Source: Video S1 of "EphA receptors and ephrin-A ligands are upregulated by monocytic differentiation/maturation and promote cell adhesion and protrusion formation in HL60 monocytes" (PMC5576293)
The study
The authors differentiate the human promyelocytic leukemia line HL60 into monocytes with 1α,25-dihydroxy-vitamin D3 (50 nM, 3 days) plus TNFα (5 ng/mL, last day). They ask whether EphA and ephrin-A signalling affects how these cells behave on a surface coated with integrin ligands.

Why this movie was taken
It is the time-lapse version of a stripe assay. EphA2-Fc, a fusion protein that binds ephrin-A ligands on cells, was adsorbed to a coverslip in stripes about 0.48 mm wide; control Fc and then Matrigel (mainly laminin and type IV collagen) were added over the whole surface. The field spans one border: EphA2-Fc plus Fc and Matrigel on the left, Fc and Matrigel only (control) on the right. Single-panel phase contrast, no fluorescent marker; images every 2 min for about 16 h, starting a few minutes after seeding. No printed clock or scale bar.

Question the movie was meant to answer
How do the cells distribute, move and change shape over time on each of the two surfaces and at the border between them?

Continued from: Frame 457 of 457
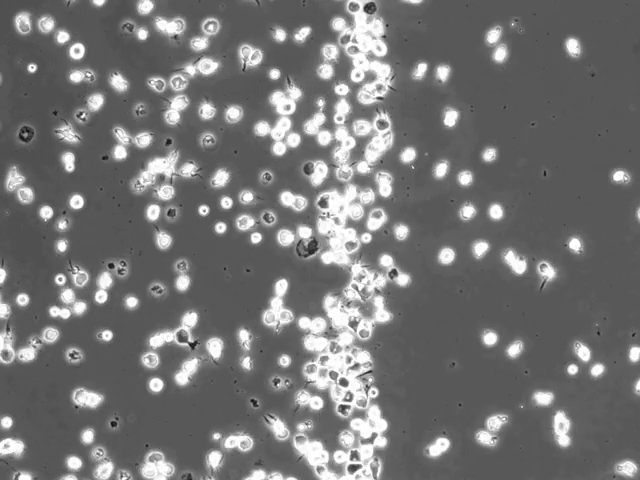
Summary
HL60 monocytes grip Matrigel presumably through integrins, and EphA2-Fc probably adds a second hold by binding their ephrin-A. Most cells began round, already denser on EphA2-Fc. Spreading rose there within 10 minutes and peaked near 40; a smaller control wave peaked near 50, and both then partly reversed. From about 2–4 h control cells paired and parted but moved mostly toward the stripe, at about two cell widths per hour, the same general way as loose dead bodies drifting roughly ten times faster. A slow current thus probably carried cells whose Matrigel grip kept slipping. Stripe cells, even unspread ones, mostly stayed. Between about 3.8 and 4.7 h a broken column formed along the stripe edge, nearly continuous by about 8 h. About 50 control cells can be followed in, and at most two, both doubtful, out. Cell cover in the edge band more than tripled, paused near 8 h, and later grew mainly inward, while cover on the control side fell by about a third from its 4 h level. Several arrivals flattened within minutes of touching the stripe, then contracted while still held.

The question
Distribution and movement are clear: cells accumulate along the EphA2-Fc edge (frames 143, 256, 357, 457), largely by capture from the control side, and many stripe cells stay fixed, whereas most control cells move (116–457). Their movement is not crawling alone: it has a common direction, and when the drift of loose bodies swings along the border, theirs does too (383–446). Shape is less clear: flattened, stretched or fibre-bearing cells are commoner on EphA2-Fc and often follow arrival (frames 104, 160, 216, 291), but spreading is reversible, occurs on control too, and some dark cells are probably dying. Exits from a crowd are harder to follow than entries. Uneven seeding explains the starting difference, excess protein at the edge remains possible, and tethering cannot be separated from reverse signalling. In liver macrophages, EphA2-Fc stripes under an integrin ligand also held about twice as many cells as control (PMC9775184).

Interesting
1. The column keeps a straight outer face, on the side the current comes from. Cells probably stop where they first meet EphA2-Fc, and later ones pack behind. In the companion ephrin-A1-Fc movie, net movement on the sparser side runs away from the border and no dense edge column forms, which fits but does not prove this, since the protein differs. Repeat with flow stopped or reversed, tracer beads, Fc-only stripes and soluble EphA2-Fc competition.

2. Cells can spread within two to four minutes of reaching the stripe, yet round cells stay fixed for hours. EphA2-Fc may trigger integrin engagement while retention needs no sustained spreading. I am confident of the behaviour, less of the mechanism. Block integrins or myosin II, and separately remove GPI-anchored ephrins with phospholipase C, then measure the delay from contact to spreading, and retention.

3. Solitary dark, probably dead bodies drift evenly, but one beside bright partners moved slowly, stalled and reversed against the drift. Live monocytes might anchor, drag or try to engulf dying cells. I am unsure. Use a viability dye and annexin V, with tracer beads to map flow.

